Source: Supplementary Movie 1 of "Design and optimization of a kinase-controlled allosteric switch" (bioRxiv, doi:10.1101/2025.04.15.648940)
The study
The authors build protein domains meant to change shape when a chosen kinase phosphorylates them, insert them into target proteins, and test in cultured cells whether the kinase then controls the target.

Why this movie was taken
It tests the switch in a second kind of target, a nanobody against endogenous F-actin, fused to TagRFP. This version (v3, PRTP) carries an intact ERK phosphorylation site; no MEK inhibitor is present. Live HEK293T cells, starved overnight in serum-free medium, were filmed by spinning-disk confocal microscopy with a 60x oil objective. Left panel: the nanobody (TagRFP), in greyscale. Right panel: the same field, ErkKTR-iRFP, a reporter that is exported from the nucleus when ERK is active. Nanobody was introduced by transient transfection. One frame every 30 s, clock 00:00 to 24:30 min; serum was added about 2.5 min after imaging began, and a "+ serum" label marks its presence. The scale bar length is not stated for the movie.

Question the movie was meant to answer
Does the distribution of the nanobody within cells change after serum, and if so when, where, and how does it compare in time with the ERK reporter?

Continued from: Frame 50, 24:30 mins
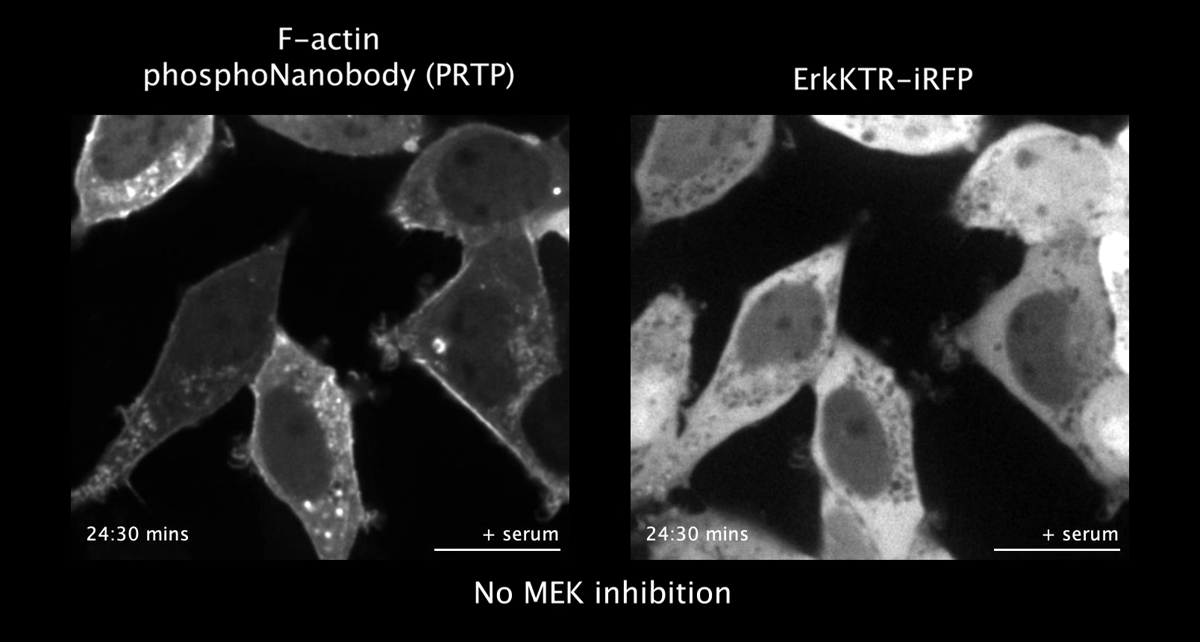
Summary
Serum receptors are known to signal through Ras, Raf and MEK to ERK, which phosphorylates the KTR, driving its nuclear export, and by design the nanobody's switch. In starved cells (00:00) the KTR was about even between nucleus and cytoplasm, and the nanobody was mostly diffuse. Within about a minute of serum (03:30) the cells contracted and blebbed, probably through RhoA–ROCK, and thin nanobody rims appeared while nuclei still held KTR. KTR export became visible at 04:30–05:00 in the right-hand cell, by 06:00–06:30 in the elongated, central and upper-left cells, and weakly from 07:30 in the upper-right cell. Nuclear KTR was lowest at about 08:00–10:00 in most cells, partly returned by 14:00–19:00 in all but the central cell, then fell again toward 22:30, suggesting a peak, easing and weaker second wave of ERK activity. Blebs regained nanobody outlines and retracted, contraction eased, and the right-hand cell's corner repeatedly ruffled, apparently taking in a vesicle at 16:00. Rims lasted to the end, and the right-hand cell's lower flank brightened from 19:00.

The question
Yes for the change, only partly for its cause. Diffuse at 00:00, the nanobody lines cell edges from 03:00–03:30, is clear at 05:00 and is still there at 24:30. KTR at the same edges shows no early rim, so cell thickness does not explain it. In the upper-left cell the rim leads nuclear KTR loss by about 1.5 minutes, then strengthens alongside it. Afterwards they only loosely agree: that cell keeps a strong rim while its KTR is nearly even at 15:30–20:00, whereas the right-hand flank's rim grows with renewed export. KTR lag could explain the early start; slow release or dense F-actin could explain the persistence. The companion movies favour the switch: with the MEK inhibitor (PRTP), cells still retract and bleb after serum but KTR stays in nuclei and no comparable rims form; with the mutated site (PRAP), KTR leaves nuclei but edges stay nearly unchanged, apart from one cell already rimmed before serum. These are few cells per condition, and without an independent F-actin marker, growing cortical actin may still add to the signal.

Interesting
1. Contraction precedes visible KTR export, and also occurs in the MEK-inhibited movies, so it does not need MEK. Some blebs lack a nanobody rim before gaining one and retracting; the upper-left cell's bleb shows old and new cortex together. Serum lipids probably trigger ROCK-driven tension, followed by cortex rebuilding. I am confident of the order, less so of the pathway. Test with ROCK inhibition, purified LPA versus EGF, and an independent actin marker.

2. A KTR-free vesicle appears at the base of the right-hand cell's ruffle at 16:00 and moves inward by 22:30, and nanobody later forms a partial ring on a second small compartment. Macropinocytosis fits the first; an actin coat or trapped TagRFP, the second. Moderate confidence in uptake, low in the ring's cause. Test with fluorescent dextran, Rab5 and LAMP1 markers, and z-stacks.

3. After its first peak, nuclear KTR partly returns in four cells, then falls again in each. Feedback oscillation of ERK is plausible, and partial KTR return also occurs in the uninhibited PRAP movie. Moderate confidence in the return, since nuclear nanobody does not rise with it, and lower in the second wave, because focus could contribute. Test with longer filming, a nuclear marker and z-stacks.

